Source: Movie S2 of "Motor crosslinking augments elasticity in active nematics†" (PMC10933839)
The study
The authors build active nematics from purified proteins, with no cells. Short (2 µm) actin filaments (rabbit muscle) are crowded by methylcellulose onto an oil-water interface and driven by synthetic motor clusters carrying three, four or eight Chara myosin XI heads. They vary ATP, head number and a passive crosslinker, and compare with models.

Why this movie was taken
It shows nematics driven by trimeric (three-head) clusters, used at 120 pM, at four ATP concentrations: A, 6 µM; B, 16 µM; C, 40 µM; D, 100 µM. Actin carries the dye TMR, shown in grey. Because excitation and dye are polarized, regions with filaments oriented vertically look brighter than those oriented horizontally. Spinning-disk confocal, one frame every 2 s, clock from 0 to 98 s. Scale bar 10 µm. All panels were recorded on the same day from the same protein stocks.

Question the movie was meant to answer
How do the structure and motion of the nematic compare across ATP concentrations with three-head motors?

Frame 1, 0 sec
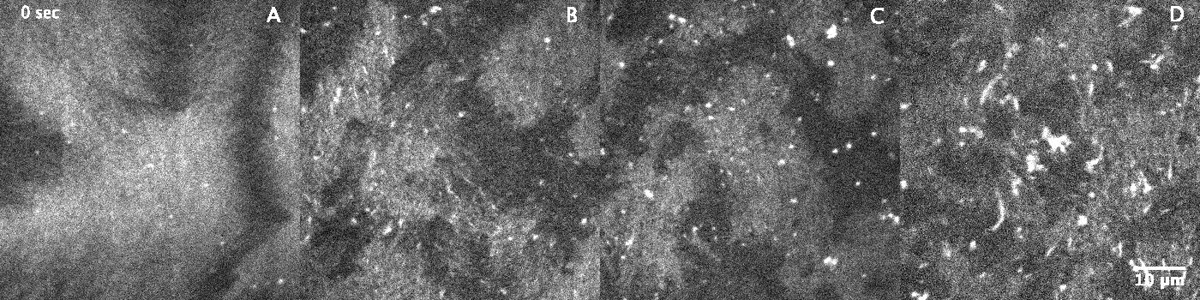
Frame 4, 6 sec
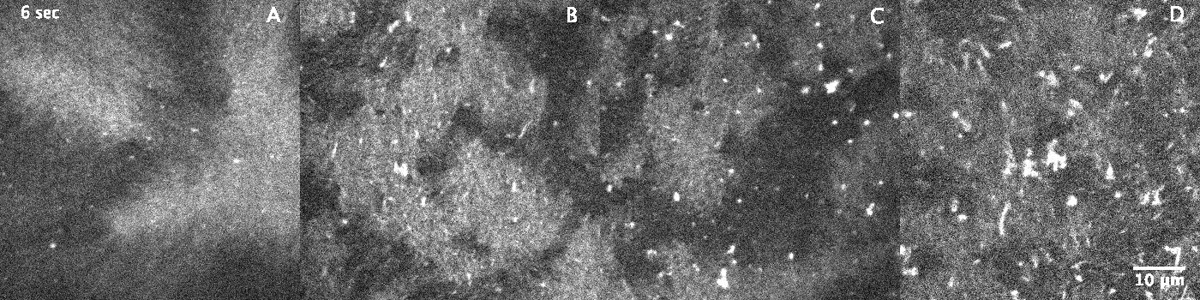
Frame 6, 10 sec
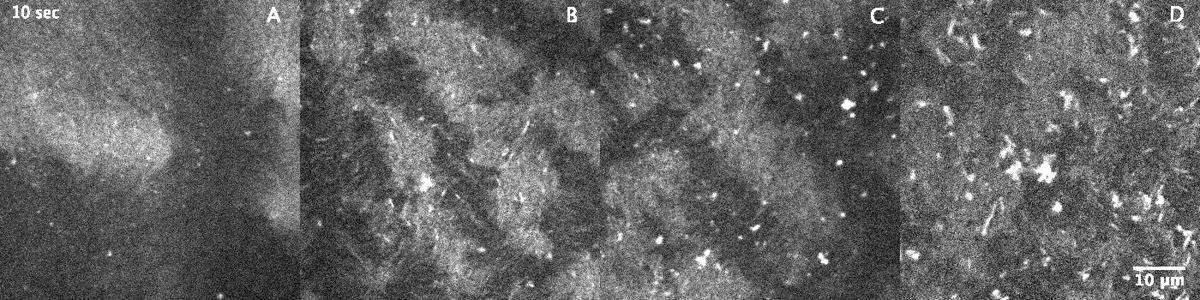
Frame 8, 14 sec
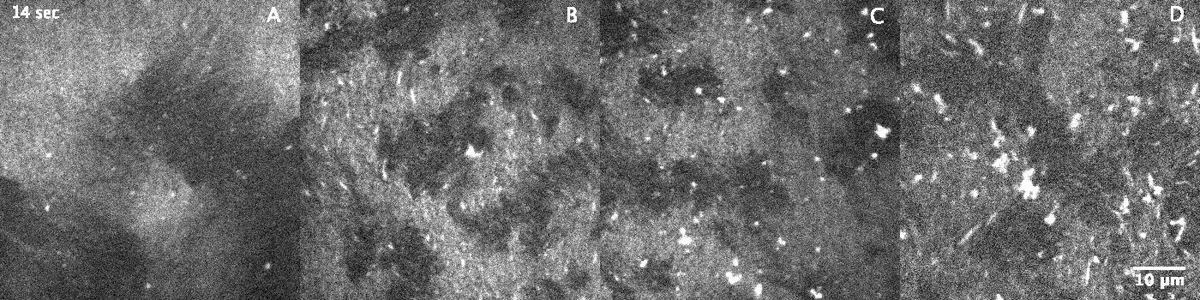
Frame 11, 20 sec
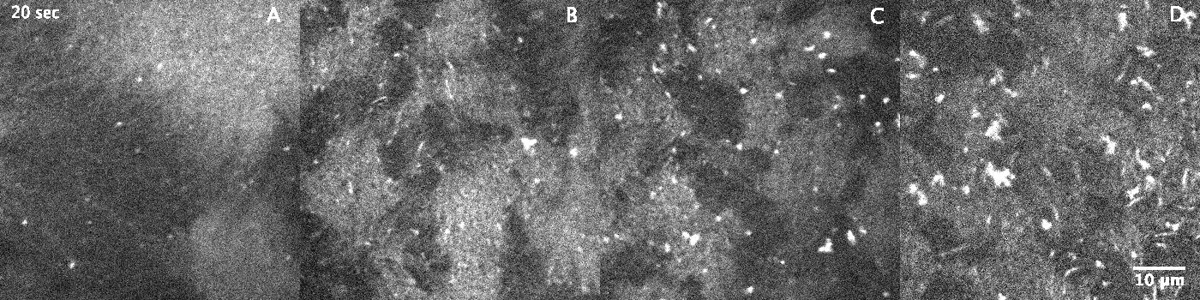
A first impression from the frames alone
The 100 µM nematic departs from activity scaling: finest domains together with slowest flow. Frames and measurements: shading correlation length falls from about 11.5 to 7, 7 and 5 µm from 6 to 100 µM ATP, while typical tracer speeds are about 2.1, 2.5, 2.1 and 0.75 µm/s. Established theory: in simple active nematics, more active stress shrinks the texture and speeds the flow. The 6 to 16 µM step fits this loosely, with smaller domains, similar or faster flow and quicker turnover. The 100 µM panel breaks it, because texture is finest while flow is slowest and shading contrast is about half. Inference: fine texture at 100 µM is not a sign of high activity. Weakened nematic order or elasticity, from lost crosslinking, actin drawn into aggregates or shorter filaments, would shrink domains while low stress slows flow. There may be two regimes in one ATP series, with a crossover between 40 and 100 µM.

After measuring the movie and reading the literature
High fuel gives fine texture but slow flow
In one film of actin filaments stirred by three-headed motors, the highest fuel level gave the finest pattern and the slowest flow, a result the authors already plot and explain by motors holding filaments together less and so making the film softer.

The tests that would settle the cause cannot be run on this movie: elasticity, filament length, interface density, two-polarization order and ATP steps between 40 and 100 µM. There is one sample per ATP level. What follows separates the trend, which is seen, from the mechanism, which is not.

Seen: in this trimer series the 100 µM panel has the finest texture and the slowest flow. Shading length is 11.7, 6.35, 6.15 and 3.46 µm at 6, 16, 40 and 100 µM ATP, with 100 below 40 µM in 5 of 5 time blocks. Pasting the 100 µM panel's bright objects or its mask on the 40 µM panel leaves that at 5.96 µm, so aggregates do not fake the result. Spot displacements average about 2.4, 2.4, 2.5 and 1.1 µm/s; slow pairs are commoner at 100 than at 40 µM in 5 of 5 blocks, and the measure passes a synthetic control. Texture without aggregates moves at about 0.8 µm/s. Contrast is 0.73 of the 40 µM panel, not half, and unknown display scaling prevents reading it as order.

Not repeated in full: neither other movie shows finest and slowest together. Tetramers slow again at 100 µM, but 6 µM is as slow and the shading is no finer than at 40 µM. Octamer panels are too small for a firm test.

Explanation, inferred: clusters bridge filaments less at high ATP, elasticity falls, and both domain size and speed shrink. This is the source paper's thesis. Its fixed-elasticity model fails in the reader's way (Fig. 1), it plots this series (Fig. 3E,F; S8; S10), and filamin restores both size and speed (Fig. 4). That last result supports reduced elasticity and contradicts the reader's expected rescue without faster flow. Against it, the model underpredicts the size of the changes, and slowing at 100 µM is clear in the 120 pM trimer replicate but not at 60 pM (S11). Aggregation and shorter filaments remain possible contributors.

Left as new is one doubt. At 40 µM the paper gives about 0.8 µm/s, but spot statistics match a synthetic flow of 2.5 and not 0.8 µm/s, and texture cannot be tracked at 2 s. The decline may thus be a plateau followed by a drop. Against: one block of five lacks a spot signal, the authors' code was not rerun, and they report 2.5 µm/s for similarly untrackable tetramers.

Verdict: observation confirmed in 1 of 1 trimer series; interpretation partly right; already in the source paper.

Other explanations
1. Actin drawn into aggregates, thinning or loading the film (about 10% as main cause). For: D has most bright objects (47 per frame against 35 in C) and lowest contrast. Against: octamer panels have many bright objects with large domains; filamin restores size and speed with some aggregates present. Bright objects do not bias the length measure, but interface actin density was not measured, so a physical effect is not excluded.
2. Shorter filaments at 100 µM (about 5%). Capping and one hour on ice were the same, but polymerisation was done in each ATP concentration; length per sample not measured.
3. Sampling artefact making D look slow (under 5%). Masked texture and spots agree on slow motion; the statistic passes its positive control.
4. Weak nematic order in itself (about 5-10%, may coexist with low K). Contrast is lower and not explained by small domains, but display scaling is unknown; needs two polarizations.
5. Lower stress alone: would lengthen domains at fixed K, so cannot give both trends.

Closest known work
PMC10933839 (source, opened): the same data, trend and main explanation. Left as new: only the measured contrast drop and a doubt about the 40 µM speed.
PMC10491317 (preprint of it, passages opened): same content.
Lemma 2019, kinesin-microtubule ATP series, cited by the source as ref. 21: not found by search and not opened; per the source, ATP there changes activity rather than elasticity.
Other hits: titles and openings only; none reported this.

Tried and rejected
Window correlation as a speed for B and C: near the shuffled null, so its values there are not used. TV-L1 flow as a true speed: gives C equal to D. Small domains as the cause of low contrast: not supported. Masking or bright objects as the cause of D's short length: rejected. Slow aggregates alone as the cause of D's slow flow: rejected. Octamer lengths as a firm test: domains fill the panel, not used. A script that returned nothing was redone.
Could not be run: filament length, interface density, order from two polarizations, ATP steps between 40 and 100 µM, faster imaging.

